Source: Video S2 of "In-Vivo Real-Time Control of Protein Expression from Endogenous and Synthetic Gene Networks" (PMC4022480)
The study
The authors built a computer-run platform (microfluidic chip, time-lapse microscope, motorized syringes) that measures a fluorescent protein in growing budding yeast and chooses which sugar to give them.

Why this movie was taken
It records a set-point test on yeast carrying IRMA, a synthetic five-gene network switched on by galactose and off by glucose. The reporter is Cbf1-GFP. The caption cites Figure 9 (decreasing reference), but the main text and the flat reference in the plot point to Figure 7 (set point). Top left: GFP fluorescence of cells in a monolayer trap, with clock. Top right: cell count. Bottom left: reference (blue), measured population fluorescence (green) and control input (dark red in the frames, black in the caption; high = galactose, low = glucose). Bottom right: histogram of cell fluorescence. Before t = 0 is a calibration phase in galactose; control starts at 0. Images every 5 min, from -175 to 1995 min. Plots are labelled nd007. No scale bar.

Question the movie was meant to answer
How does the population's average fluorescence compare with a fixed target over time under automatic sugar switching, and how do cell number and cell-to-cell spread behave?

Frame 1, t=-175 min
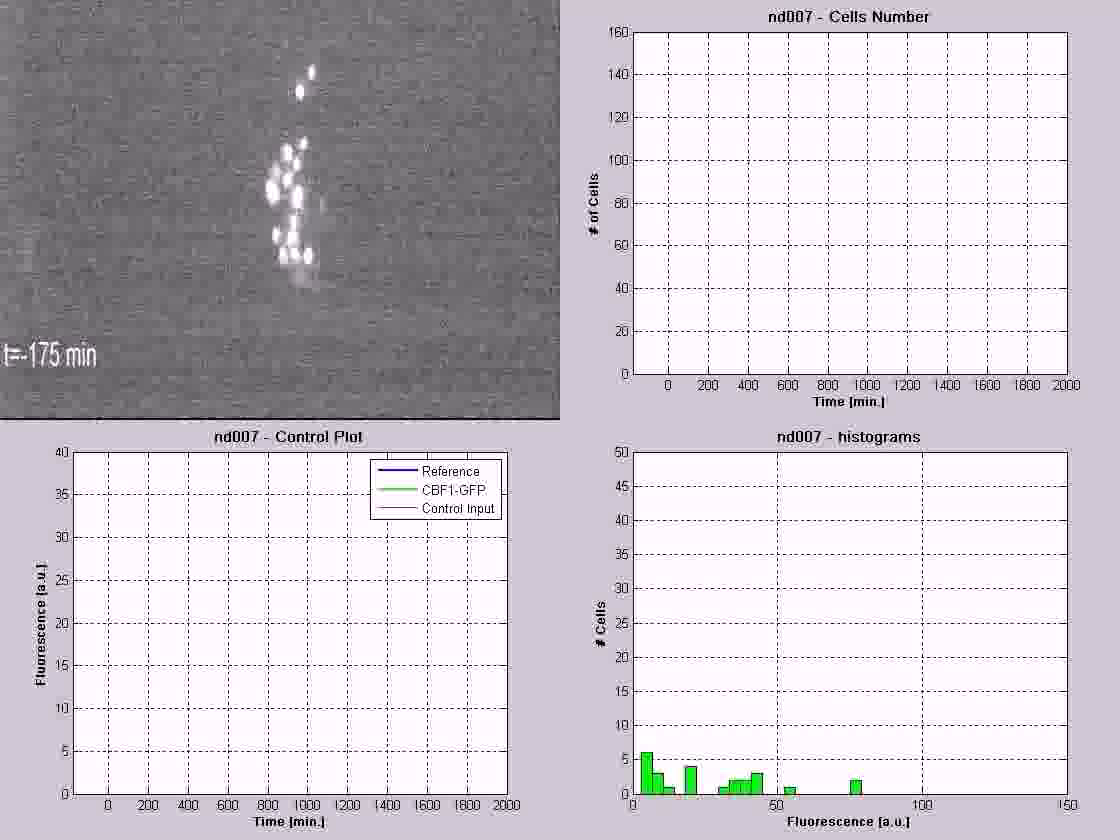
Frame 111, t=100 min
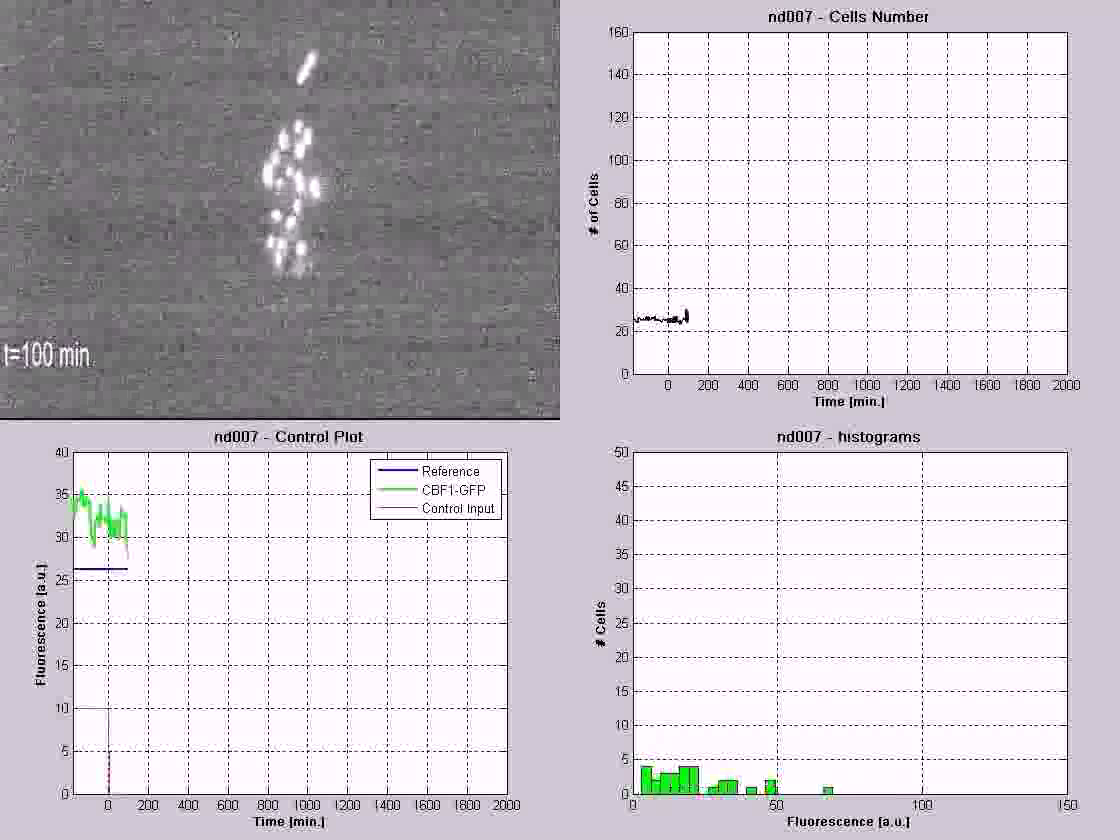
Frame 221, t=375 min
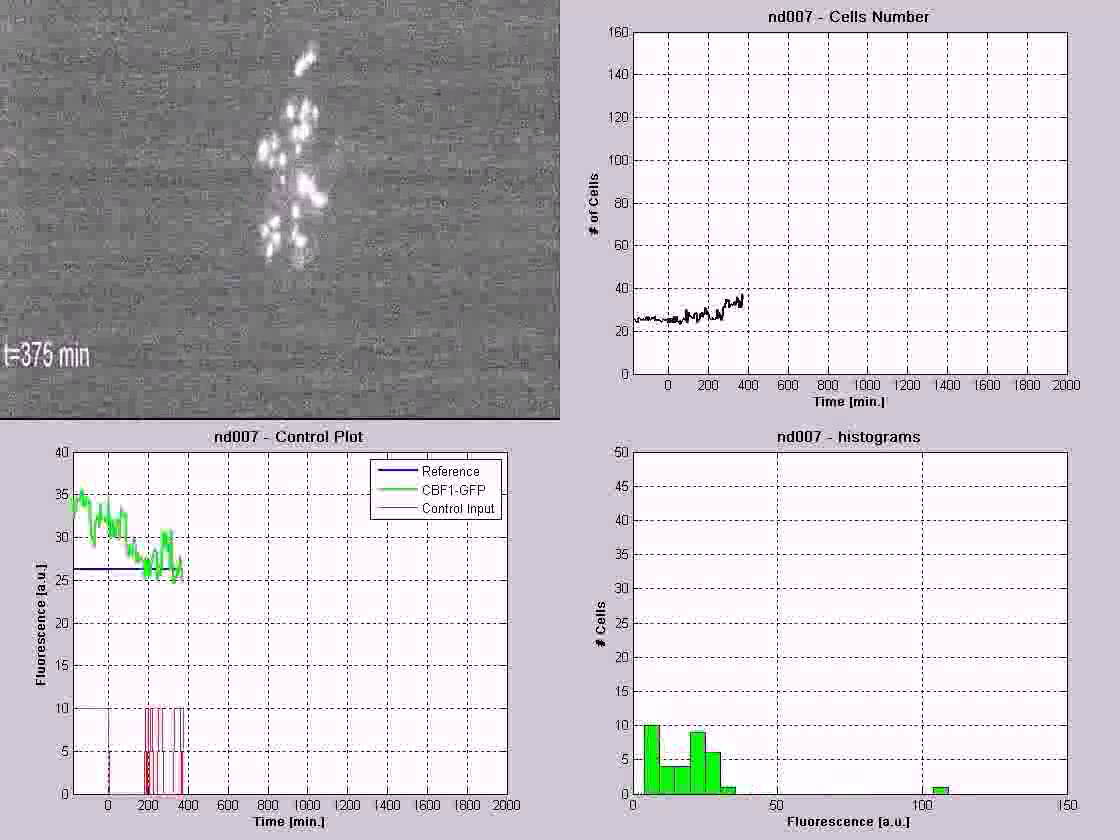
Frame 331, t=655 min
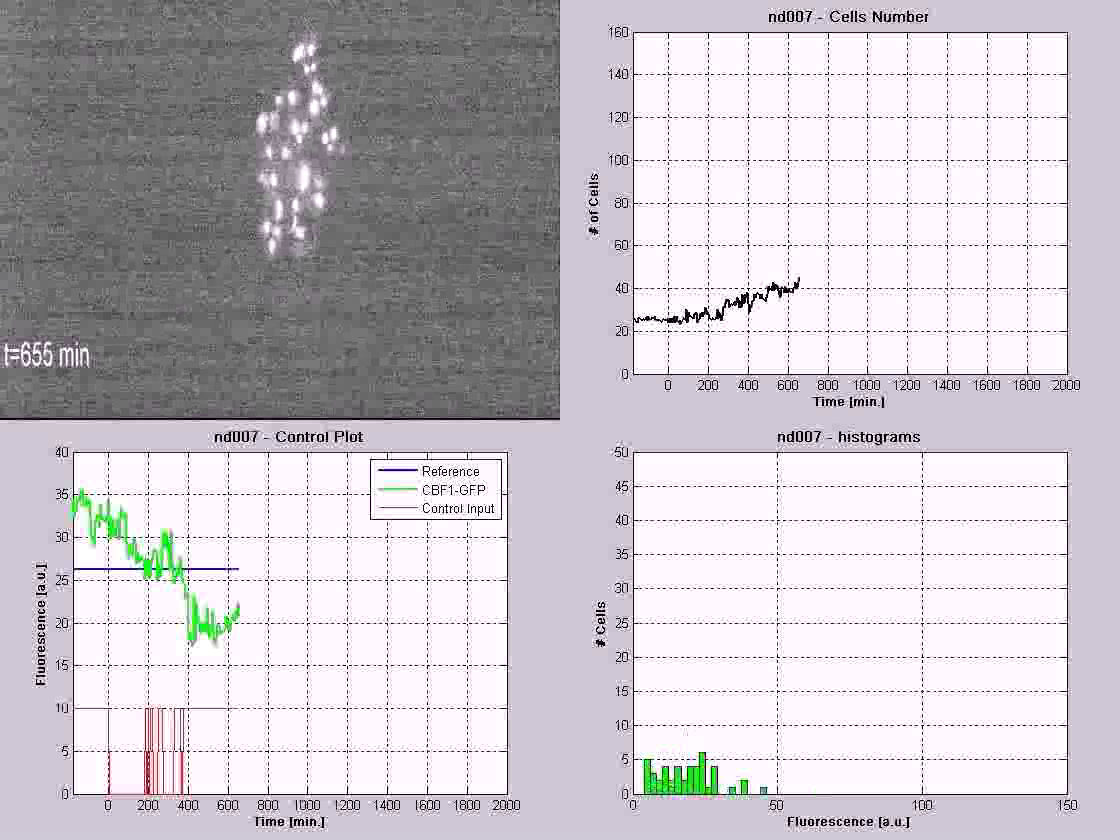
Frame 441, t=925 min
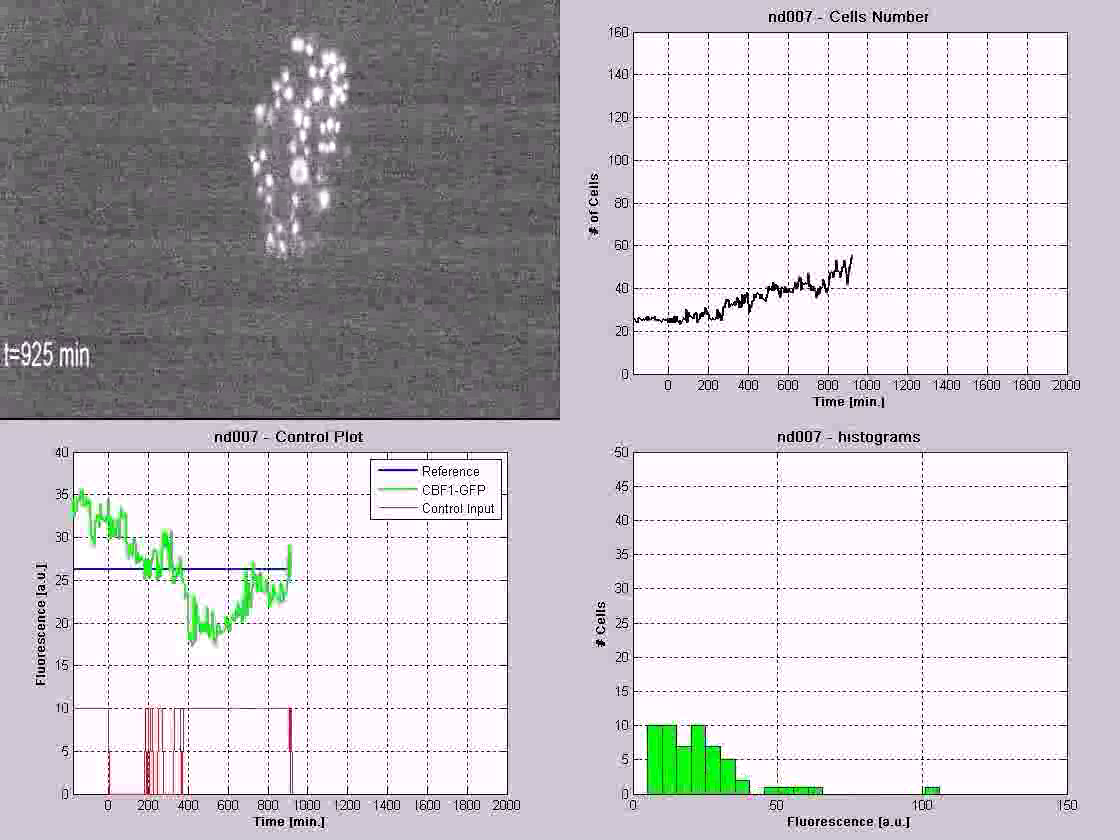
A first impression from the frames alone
The controlled 'population fluorescence' appears consistently higher than the average of the counted objects. Rough bar-by-bar readings of several histograms (for example near 385, 505, 1500 and 1995 min) give per-object means about a fifth to a third below the plotted trace, even when no extreme outlier is counted. Near 385 min the bars average about 18 while the trace reads about 24-25; near 1500 min they average about 22 against 28-29. The controlled quantity may therefore be weighted by area or pixels, or normalised differently, so large bright cells would carry extra weight. That would also explain why the fall near 395 min (26 to 18) exceeds the roughly 3 units that losing one object of about 119 among 35 should remove from a simple mean. The readings are approximate; the weighting is inference.

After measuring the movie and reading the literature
Controlled signal runs above the per-cell average
In this one movie, the fluorescence number steering the sugar supply is about a fifth higher than the simple average of the counted yeast cells, probably because the paper pools all cell pixels for control but counts each cell once for the histogram; why the pooled number is higher could not be tested.

The platform judges how strongly a yeast population expresses Cbf1-GFP and chooses galactose or glucose. The movie shows that judgement (green trace) beside a per-cell histogram. If both used the same average, the bars should reproduce the trace. They do not.

What cannot be settled comes first. The cause of the gap needs the raw cell masks, which the movie lacks. The one event test available went against the reader's idea that bright cells carry extra weight: only 2 of 20 steps in bright-object content moved the trace by more than plain rescaling would, no better than 2 of 32 dim-cell steps. The trace read-out smears steps, so the test is weak.

The gap itself is solid in this single experiment. I rebuilt the histogram for 435 frames; bar sums follow the cell count (r=0.994). The trace lies 4.0 to 4.4 units above the bar mean, in about 99% of frames; the mean is about 0.84 of the trace, so nearer 16% than a third. It survives in 62 of 62 narrow-bar frames with no outlier counted. At 5 of 5 times checked, the published coefficient of variation (Fig S16) is nearer my SD/mean than SD/trace.

The reader's 395-min argument needs trimming. The published trace slides from 27.5 to 23.4, then steps to about 19. That 4.4 step exceeds the 2.5 lost from the bar mean as the ~119 object leaves the histogram. Bright objects remain in the image there, which suggests a segmentation change rather than cell loss.

Text S1 supplies the likely reason for two numbers: the controller used one pooled mask; histograms, SD and CV used separate per-cell masks, off-line. Whether pixel weighting makes the pooled value higher is open. A whole-movie regression favours bright objects (1.10 against 0.76), but only after 400 min; earlier it reverses. A plain scale factor, different background or different segmentation remain possible. Video S1 cannot show the offset; two of three early frames deviate the same way.

Does it matter? Little for the main claim. The set point (about 26.4, roughly 80% of the HighSS line near 33, Fig 7) came from the same signal. On the per-cell scale the population sits after 635 min at 0.77 to 0.85 of its first-block mean (-175 to 95 min), against 0.73 to 0.82 on the trace (inference). Fig S15 centres an off-line SD band on an on-line average; that is a bookkeeping caution, not new biology.

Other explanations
1) Coarse-bar reading error: rejected as main cause (<3%); 62 of 62 narrow-bar frames, right-edge bound, S16.
2) Plain scale factor (trace = mean/0.84), about 12% as sole cause. FOR: over 20-frame blocks the ratio is steady (CV 3.4%) while the offset is not (27%); event slopes are alike for bright and dim cells. AGAINST: whole-movie bright/dim difference; the hand-read 395 step (4.4, where scaling predicts 3.0).
3) Different background subtraction (constant shift), about 6%. FOR: per-frame slope near 1 (0.89 to 0.99) with intercept 4.6 to 6.3. AGAINST: block slope 1.28 to 1.33 with negative intercept; offset 3.1 at 365 to 635 min, 6.1 earlier.
4) Different segmentation: dim false circles, buds or duplicates in the off-line set lower the per-cell mean, about 10%, overlapping the main explanation. Dim-fraction term not significant (3.7 +/- 2.3). Fig S9 shows overlapping circles, one on an out-of-focus object, and missed buds.
5) Time misalignment: rejected; best lag 0 (0 to +2), and a lag cannot give a one-sided offset.

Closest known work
Nearest: PMC4022480 (source, opened): describes both measures. Left as new: only the size of the gap (mean about 0.84 of the trace) in this one experiment.
PMC6484782 (opened; computer-controlled yeast microfluidics): circle detection builds a binary mask and average fluorescence is integrated over the selected pixels; single cells tracked separately. Same design; no comparison of the two averages in the passages read.
PMC5688142 (opened; bacterial single-cell control): uses the 97th percentile pixel in a fixed box, citing robustness to cell size and segmentation errors. Same concern, different solution and organism.
PMC12151482 (abstract only): population and single-cell views of noise differ for biological reasons.
Seven searches found no paper quantifying this gap.

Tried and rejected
Event test for extra bright-object weight: no support (2 of 20 bright steps, 2 of 32 dim steps exceed plain scaling). Splitting the regression at 400 min: bright excess after, reversed before. Median (further below) and intensity-weighted mean (far above) both miss the trace level. Green-colour decoding of the trace is smeared and lost points near 365 to 380 min; a luminance decode was added (2 spikes replaced) but still smears single-step changes, so Figs 7 and S15 were read by eye. Correlation of block offset with spread (0.59), mean (0.63) and cell number (-0.53) does not separate models. S1 centroids fail in sparse early frames, so printed values were used. Area weighting was not tried on the display image: contrast-saturated, no phase masks, spot size need not equal cell size.

